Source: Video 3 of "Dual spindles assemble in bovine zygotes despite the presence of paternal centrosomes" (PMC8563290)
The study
The authors fertilise cow oocytes in vitro and use fixed-cell staining and live light-sheet microscopy to study how the spindle is built in the first mitosis of the zygote, when the two parental genomes start in separate pronuclei and centrioles come from the sperm.

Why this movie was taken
It is one of the live recordings of an untreated zygote, injected with mRNA at the pronuclear stage. The two pronuclei in this zygote were about 60 µm apart; this movie shows only the volume around one of them, as a single 3D-rendered panel. Magenta is H2B-mCherry (chromatin). Green is a microtubule marker: the movie caption says EGFP-MAP4 (lattice), but the matching figure legend says EB3-mEGFP2 (growing tips), so which one is unsure. Overlap looks whitish. Stacks were taken every 2.5 min. The printed clock runs from 0 to 1 h 52 min 30 s; recording starts 2.5 min before nuclear envelope breakdown of the other pronucleus. Scale bar 10 µm.

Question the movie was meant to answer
How do microtubules become arranged around the chromosomes of this one pronucleus, and what do those chromosomes do over time?

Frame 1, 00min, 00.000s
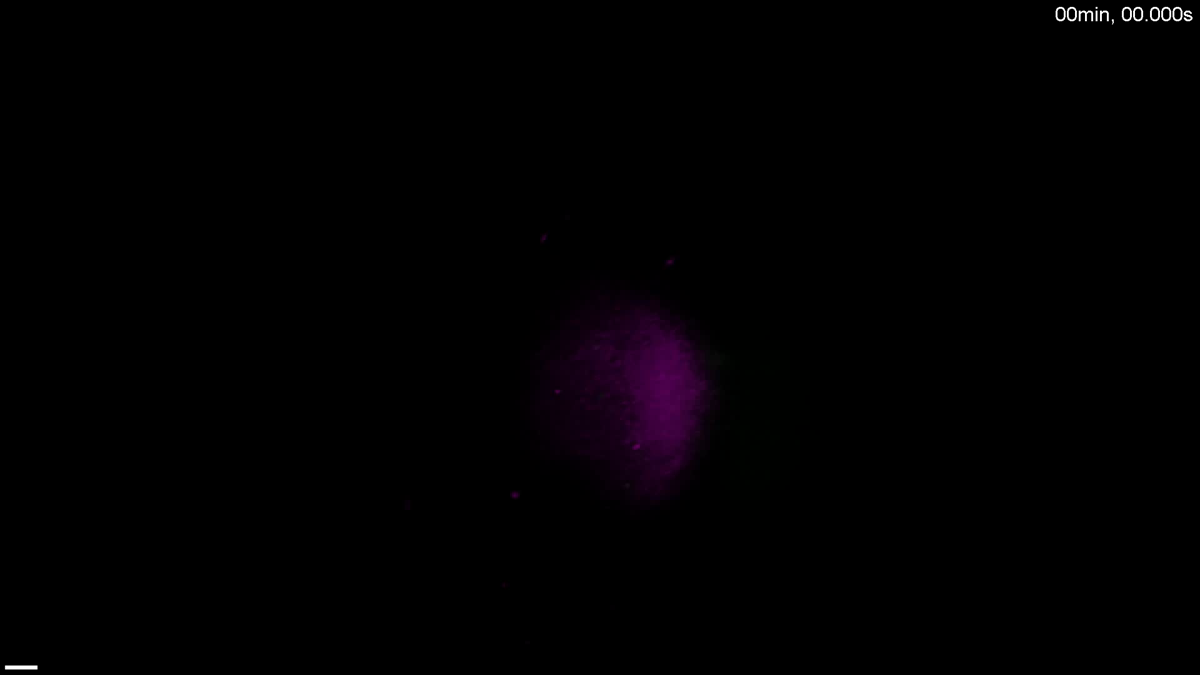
This is a fertilised cow egg about to enter its first mitosis, with the maternal and paternal genomes still enclosed in separate pronuclei. In many animal zygotes the sperm-derived centrioles build centrosomes that draw the pronuclei together and nucleate the spindle. In mouse zygotes, which lack centrioles, microtubules instead gather around each genome and form two spindles that later align. The cow zygote has centrosomes, but here the pronuclei lie about 60 µm apart, so following one of them tests what microtubules do around a single parental genome, and whether its chromosomes can be organised without close contact with the other.

The pronucleus appears to be still intact and late in prophase at most: H2B fills a rounded body with a fairly smooth limit, no separate chromosomes can be resolved, and the microtubule marker is not detectable inside. H2B is denser along one side, perhaps because chromatin is clustered there, although uneven illumination or rendering depth could exaggerate this. Just outside that same side lie a barely detectable microtubule haze and a small, slightly stronger patch at the nuclear edge. The patch could be a centrosome, but without a centriole marker that is a guess. No spindle has formed, as expected before the nuclear envelope breaks down and microtubules can reach the chromosomes.

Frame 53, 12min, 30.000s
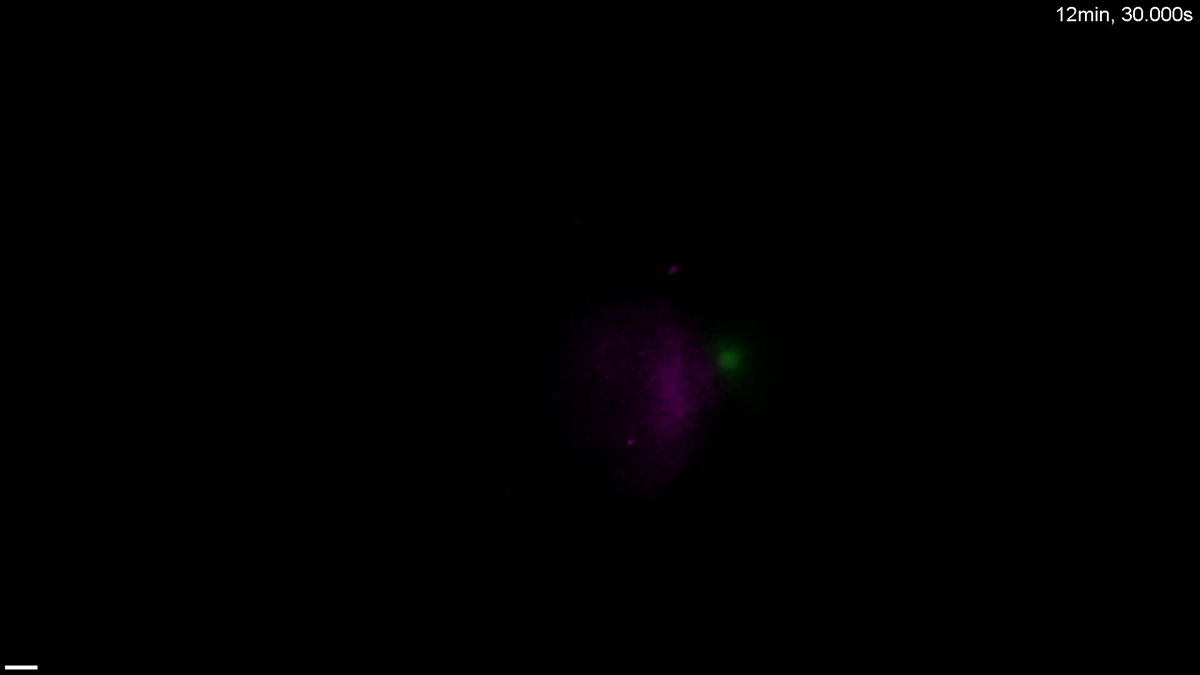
A microtubule-organising centre has switched on beside the pronucleus, and microtubules are still gathering outside the genome. The faint patch at the nuclear edge changed little for about 5 min, strengthened by 10 min, then became a bright, compact focus with a diffuse halo by 12.5 min, with peak signal more than doubling in the last step. Growth from one persistent point strengthens the earlier guess of a centrosome, although there is no centriole marker. At mitotic entry in other cells, Cdk1 and Plk1 make centrosomes recruit more γ-tubulin and nucleate more microtubules, and this probably happens here. It could be one centrosome or an unseparated pair.

The envelope still appears to exclude the microtubule marker, because the pronuclear interior stays dark while the focus brightens. H2B dims, recovers partly at 10 min and dims again, and such an up-and-down course suggests imaging or rendering rather than histone leaking out. Chromatin still fills a rounded volume and no chromosomes are resolved, so nothing yet points to breakdown.

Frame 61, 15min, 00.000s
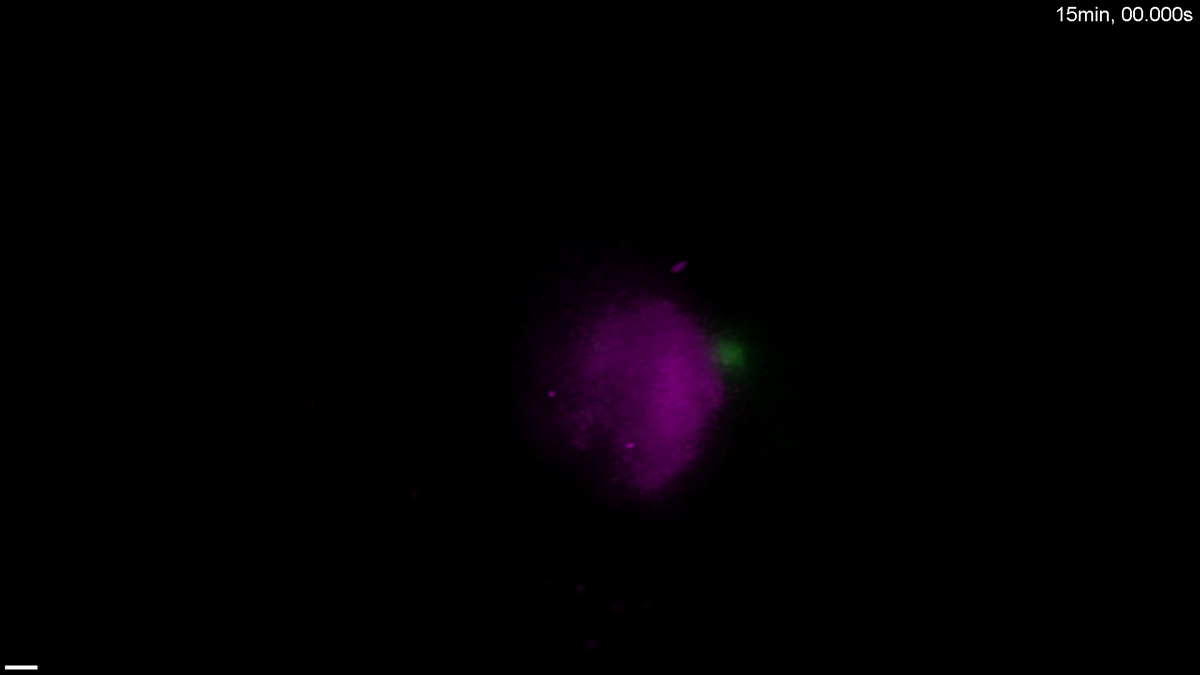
The pronucleus still holds its chromatin in one rounded mass, and microtubules remain organised from a single focus outside it. H2B is several times brighter than 2.5 min ago across the whole body, which also looks wider. Chromatin could hardly be lost and regained that fast, so the change mainly reflects imaging or rendering, and the size change cannot be trusted either.

The microtubule focus stays at the same place on the nuclear edge and is at least as bright as before, but it now covers about one and a half times the area. Its microtubules are therefore probably spreading, as expected if the organising centre keeps nucleating, though a shift in depth could also blur it. Its fixed position fits a centrosome tethered to the envelope, as dynein does in other cells, though this is a guess here. No chromosomes are resolved and the microtubule marker is still absent from the pronuclear interior, so the envelope of this pronucleus is probably still closed, although the other pronucleus should have broken down about 12.5 min ago.

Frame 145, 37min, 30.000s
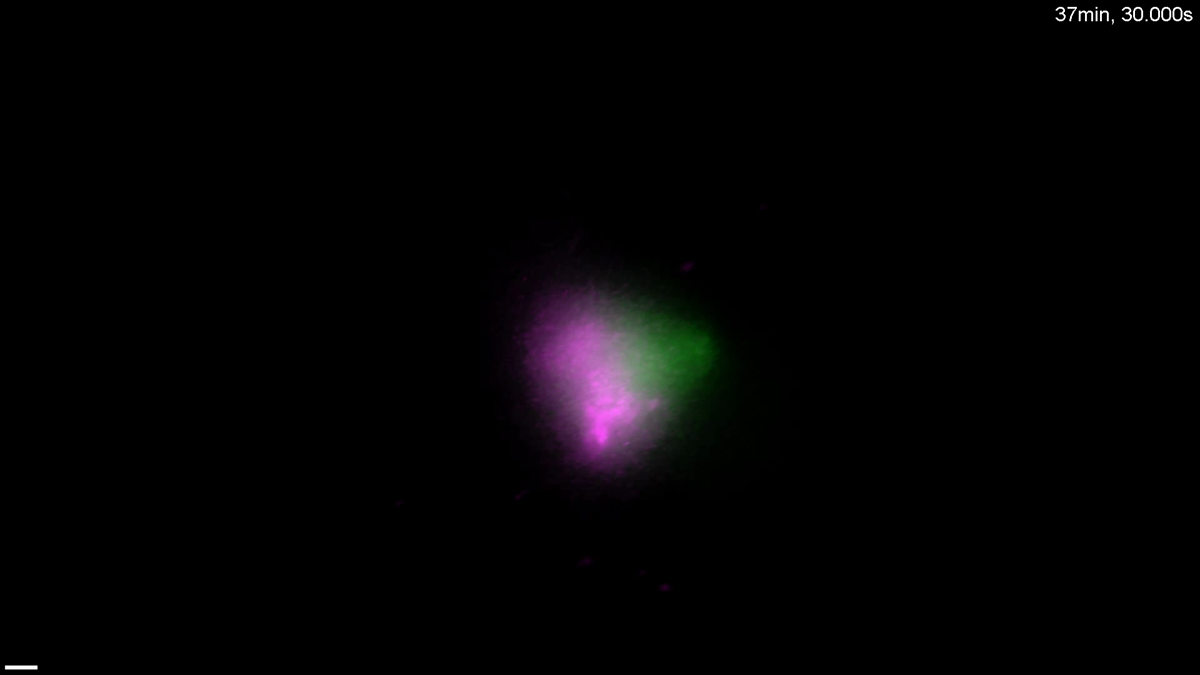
The envelope of this pronucleus breaks down between about 17.5 and 20 min, letting microtubules reach the chromosomes from a single pole. The microtubule marker is a trace inside at 17.5 min and fills the whole pronuclear volume at 20 min, then holds steady. Such an abrupt, even filling fits soluble marker flooding through an open envelope rather than microtubules growing in. There is no envelope marker, but this pronucleus appears to open roughly 15 min after the other. Its H2B then gathers into a smaller, much denser mass by 25 to 27.5 min, as expected of condensing chromosomes being drawn together.

The focus enlarges from 20 min. From 30 min, microtubules overlap the near side of the chromatin, and by 37.5 min they form a wedge, narrow at the focus and broad against the chromatin. Focus and chromatin both shift away from the focus side, the chromatin a few micrometres farther, so the gap between them grows. Growing microtubules and chromokinesins may be pushing chromosome arms away while some kinetochores attach; neither is resolved. Chromatin-driven nucleation, as in mouse zygotes, could contribute, but the asymmetry favours the focus as the main organiser. With no opposite pole visible, this resembles half a spindle, and the chromosomes are not yet a clean plate.

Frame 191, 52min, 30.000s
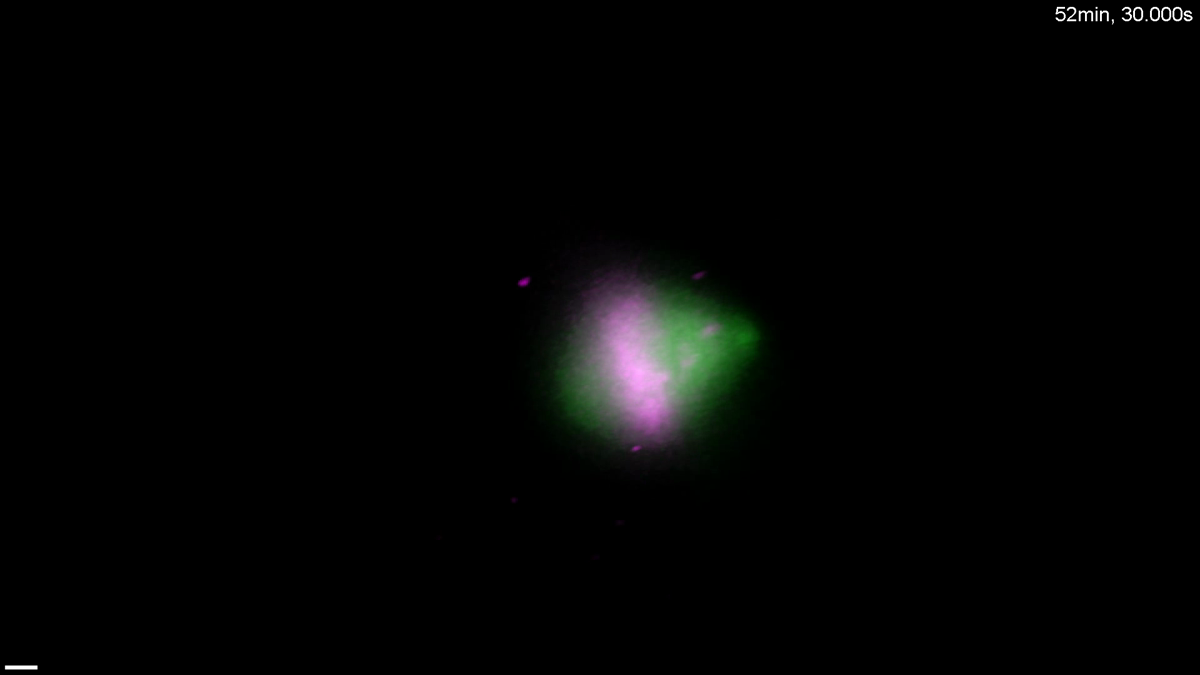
The single-pole array has become a two-sided spindle around this one parental genome, and its chromosomes are congressing. Microtubules first showed on the far side of the chromatin at about 42.5 to 45 min, then strengthened into a broad, rounded half with no bright focus. The original pole stays sharp.

That difference suggests the far half was built mainly by nucleation around chromosomes, through RanGTP and augmin in other cells, then sorted by motors. Chromatin therefore probably contributes more than the one-sided wedge at 37.5 min suggested, although microtubules crossing from the first pole, or a second centrosome hidden in depth, remain possible.

As the far half grew, H2B narrowed from a wide mass into a slanted band between the two halves, as expected if kinetochores are gaining attachments to both sides. A few H2B pieces remain between the band and the focused pole, probably uncongressed chromosomes, so alignment is incomplete. Pole and band shifted together by roughly 12 µm toward the pole side. The outline of the zygote stays in place in a companion recording of the whole cell, so the spindle itself is moving, perhaps drawn by dynein pulling on microtubules of the focused pole.

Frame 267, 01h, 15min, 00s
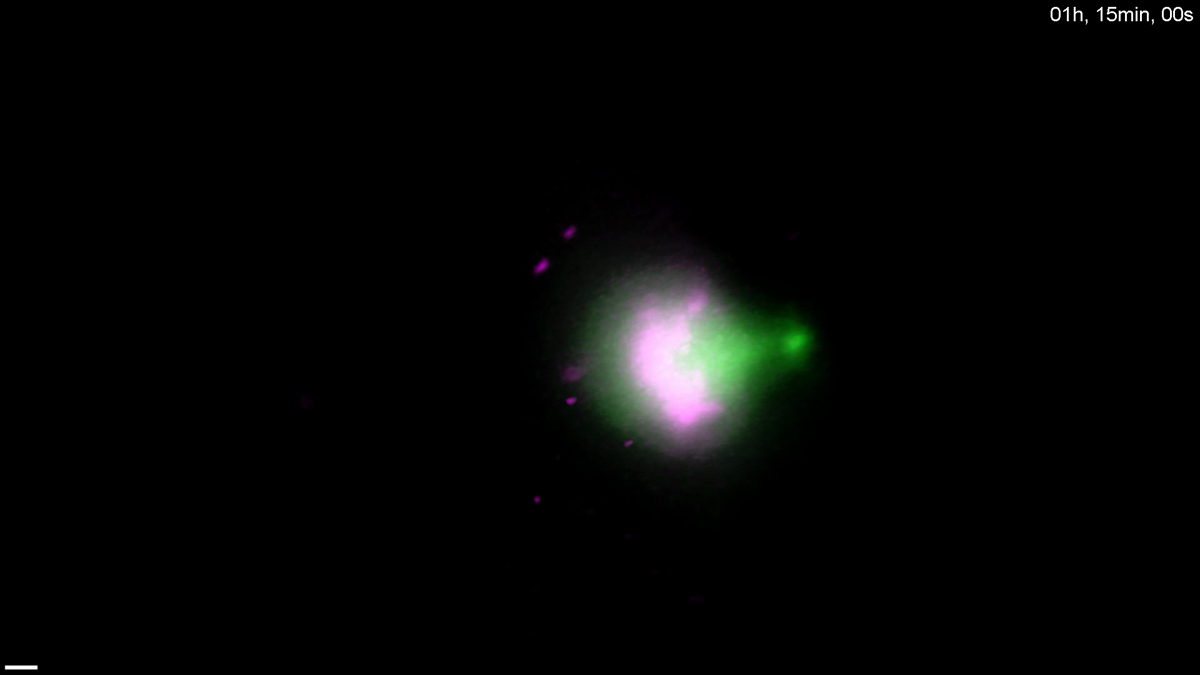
The genome is still held in one asymmetric metaphase-like spindle, and sister chromatids have not visibly separated. The uncongressed H2B pieces near the focused pole were still there at about 1 h and are not distinguishable at 1 h 2.5 min. A small piece is visible again on that side at 1 h 10 to 1 h 12.5 min, so most pieces probably joined the main mass, but perhaps not all. By 1 h 10 min that mass has curved into a crescent opening toward the focused pole. Uneven forces from the two halves could bend the plate, but a ring of chromosomes viewed obliquely could look similar.

From about 1 h, the wedge has narrowed into a neck ending in a brighter, more compact focus. The projected pole-to-chromatin distance grows by about 5 µm, so the half-spindle may have stretched as its side microtubules were lost or bundled. The far half remains rounded without a focus, weakening the case for a hidden second centrosome there. The pole has moved by about 15 µm and the chromosomes by about 10 µm toward the pole side, while the zygote's outline stays in place in a companion recording. Cytoplasmic or cortical dynein may be pulling the focus toward the cortex, with the chromosomes following.

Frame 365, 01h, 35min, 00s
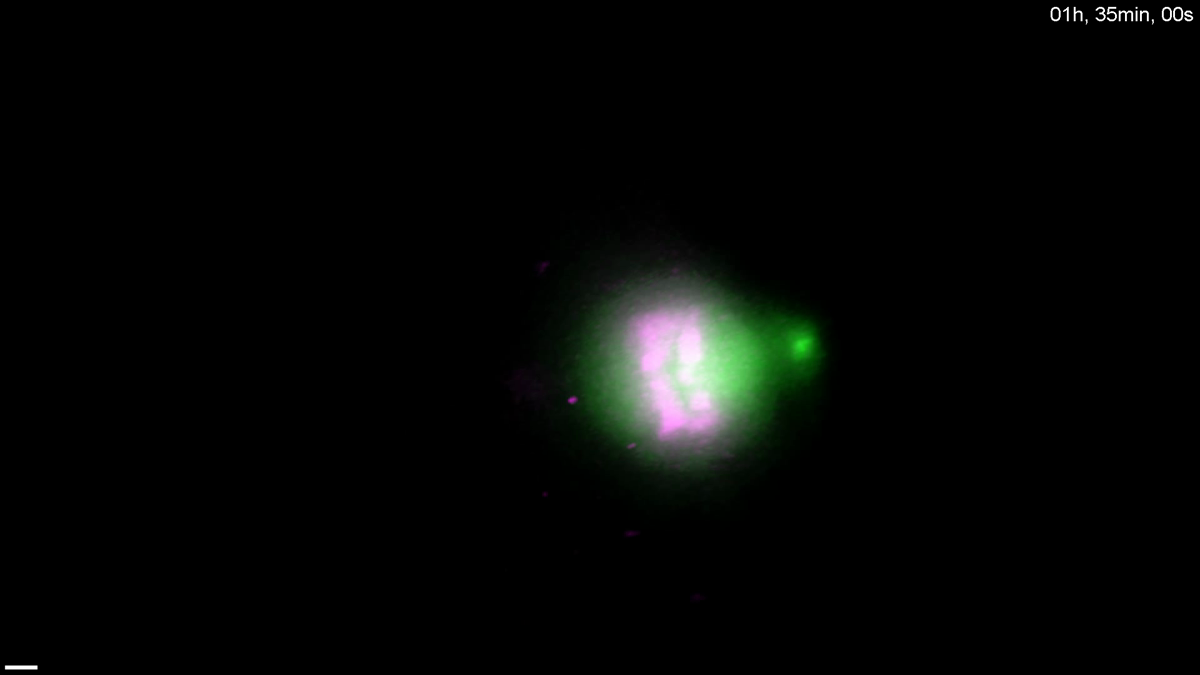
This genome is most likely still in metaphase, with its chromosomes probably arranged as a ring or curved plate seen obliquely. H2B first consolidates from the crescent into a dense mass by 1 h 22.5 min. Between 1 h 27.5 and 1 h 35 min it resolves into two roughly parallel bands across the spindle axis, with microtubule signal between them. Separating sister chromatids could begin this way, after APC/C activates separase and cohesin is cleaved. However, the bands stay joined at their ends and H2B's outer span has hardly widened, whereas anaphase should drive the sets apart within a few minutes. A ring whose middle is filled with microtubules explains the gap without chromatid separation.

The neck has broadened behind the pole since about 1 h 27.5 min, while the focus itself stays compact and brightens, as if more microtubules now run between pole and chromosomes. The far half still lacks a focus, so its attachments must be organised without an obvious centrosomal pole.

A small H2B piece lies off the main mass near the focused pole, clearest from 1 h 17.5 to 1 h 32.5 min. It is probably a chromosome that has not aligned.

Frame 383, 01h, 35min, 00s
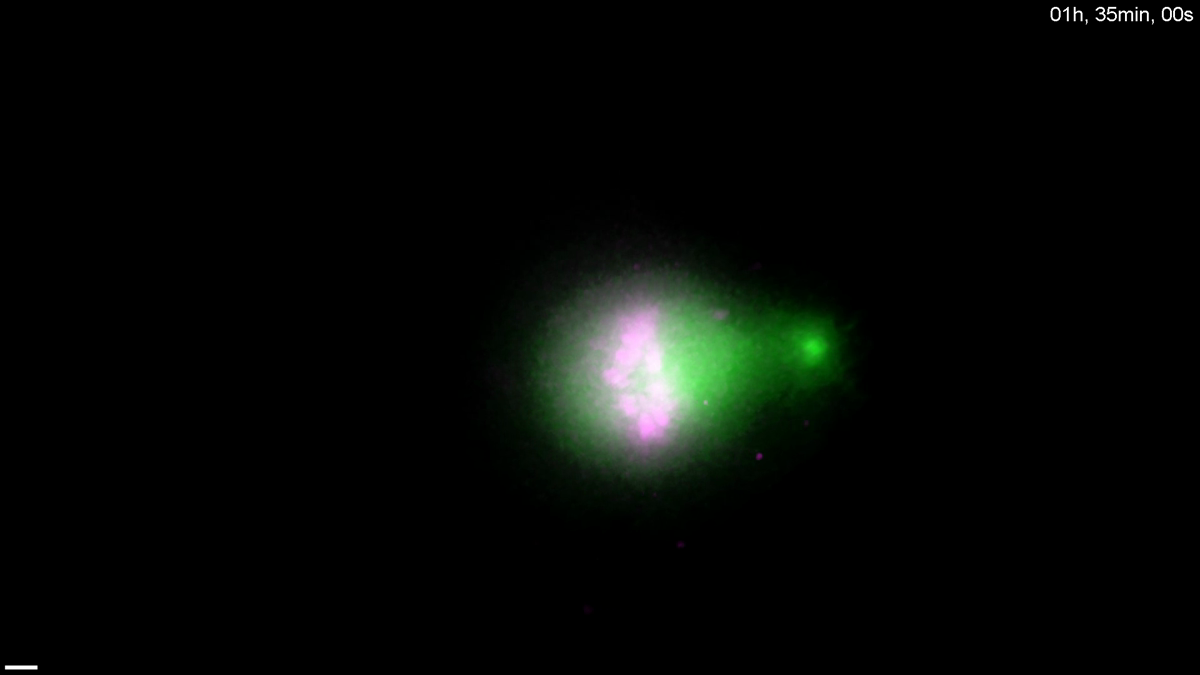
No biological time passes here: the clock stays at 1 h 35 min while the rendered volume is turned, so these are new views of one spindle. The chromosomes form a single ring-like metaphase plate. The two H2B bands merge into one narrow band when the plate is seen edge-on, then an opening reappears as the view continues to tilt. Two separated chromatid sets should keep a gap in the edge-on view, so the sister chromatids have not parted. In other cells, chromosome rings surround a central microtubule bundle, which would fit the microtubule signal inside this one.

The focused pole lies farther from the plate than the tilted view showed, about 50 µm rather than just under 40 µm, with short microtubules radiating from it as in an aster. The far half shows no focus from these angles either, further weakening the hidden-centrosome idea. A small H2B piece off the plate on the focused-pole side is probably a chromosome that has not aligned.

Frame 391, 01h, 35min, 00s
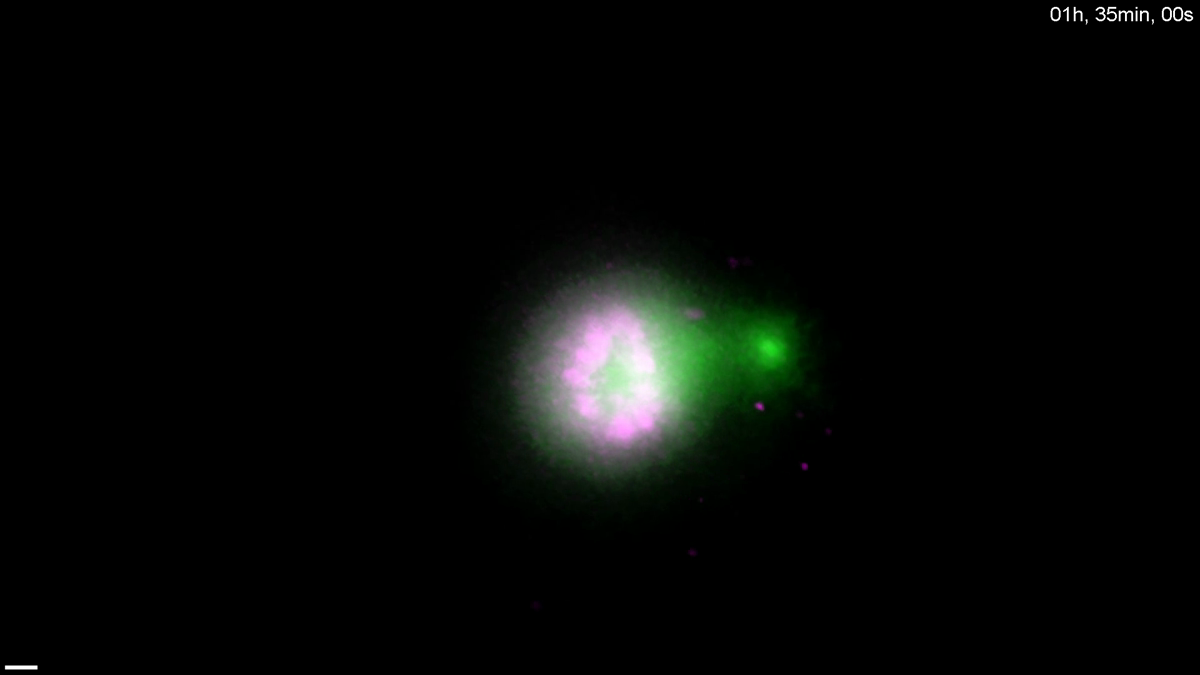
The chromosomes of this one parental genome are arranged as a ring around the spindle axis. The clock is still stopped at 1 h 35 min while the volume turns, so the opening seen earlier now widens into a nearly continuous ring of H2B lumps, which strengthens the metaphase reading over anaphase. A bovine pronucleus carries about 30 replicated chromosomes, and the lumps are probably single chromosomes or small groups.

Microtubule signal fills the middle, as expected if a central bundle excludes the chromosome arms and kinetochores attach around its surface, as in early spindles of human cells. Microtubules in front of or behind the ring could also project there.

The pole looks closer to the plate only because the axis is tilting. An elongated H2B piece keeps its place between plate and pole, supporting an unaligned chromosome. The smaller specks shift differently from the spindle, so they lie at other depths and are probably not its chromosomes.

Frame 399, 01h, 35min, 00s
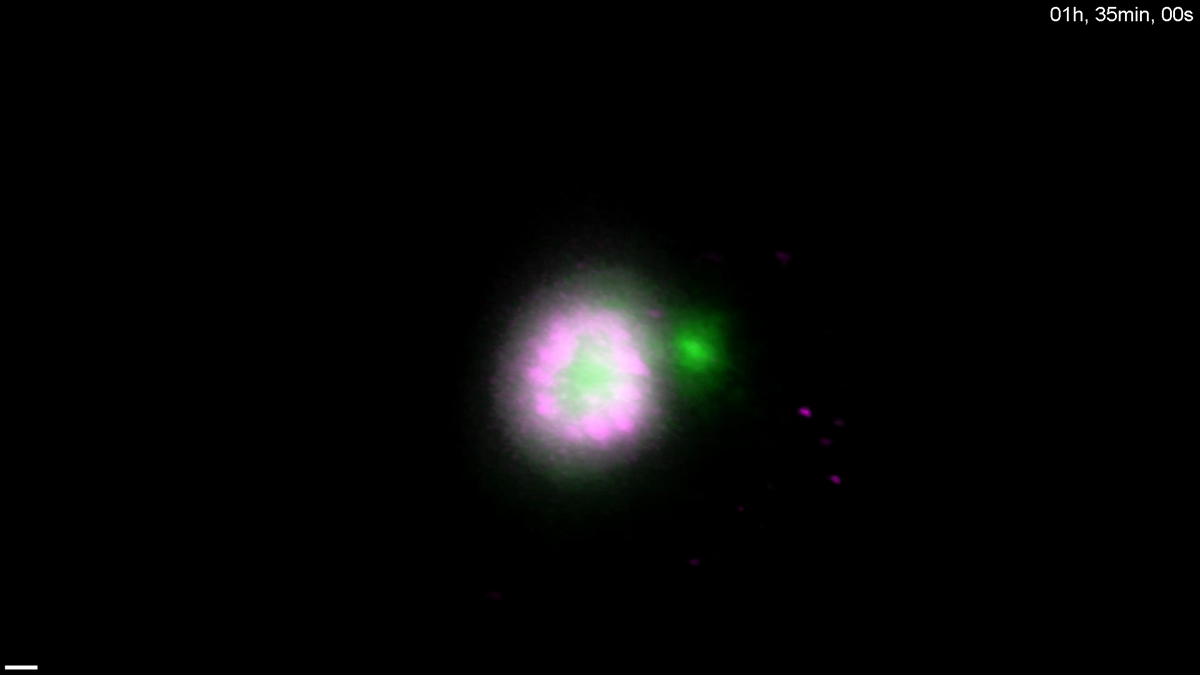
The clock stays at 1 h 35 min, so nothing has moved in the zygote; the turning volume now shows the metaphase ring almost face-on. The chromosomes of this one genome form a nearly closed circle, its H2B outline now almost as wide as tall, so the earlier oval was mostly tilt. The focused pole projects closer to the ring as its opening widens, broadly as expected if that pole lies near the ring's axis, and its separation from the ring is foreshortened rather than shortened.

Microtubule signal still fills the middle while the bright pole remains outside the circle, so the pole itself is not producing it. Spindle microtubules probably pass through the ring, with chromosomes held around them, but those above or below the plate would also project there. The weak signal now between pole and ring is no evidence of detachment, because earlier views of this same moment showed microtubules joining them. The unaligned H2B piece is almost lost against the ring's rim, through projection, not congression.

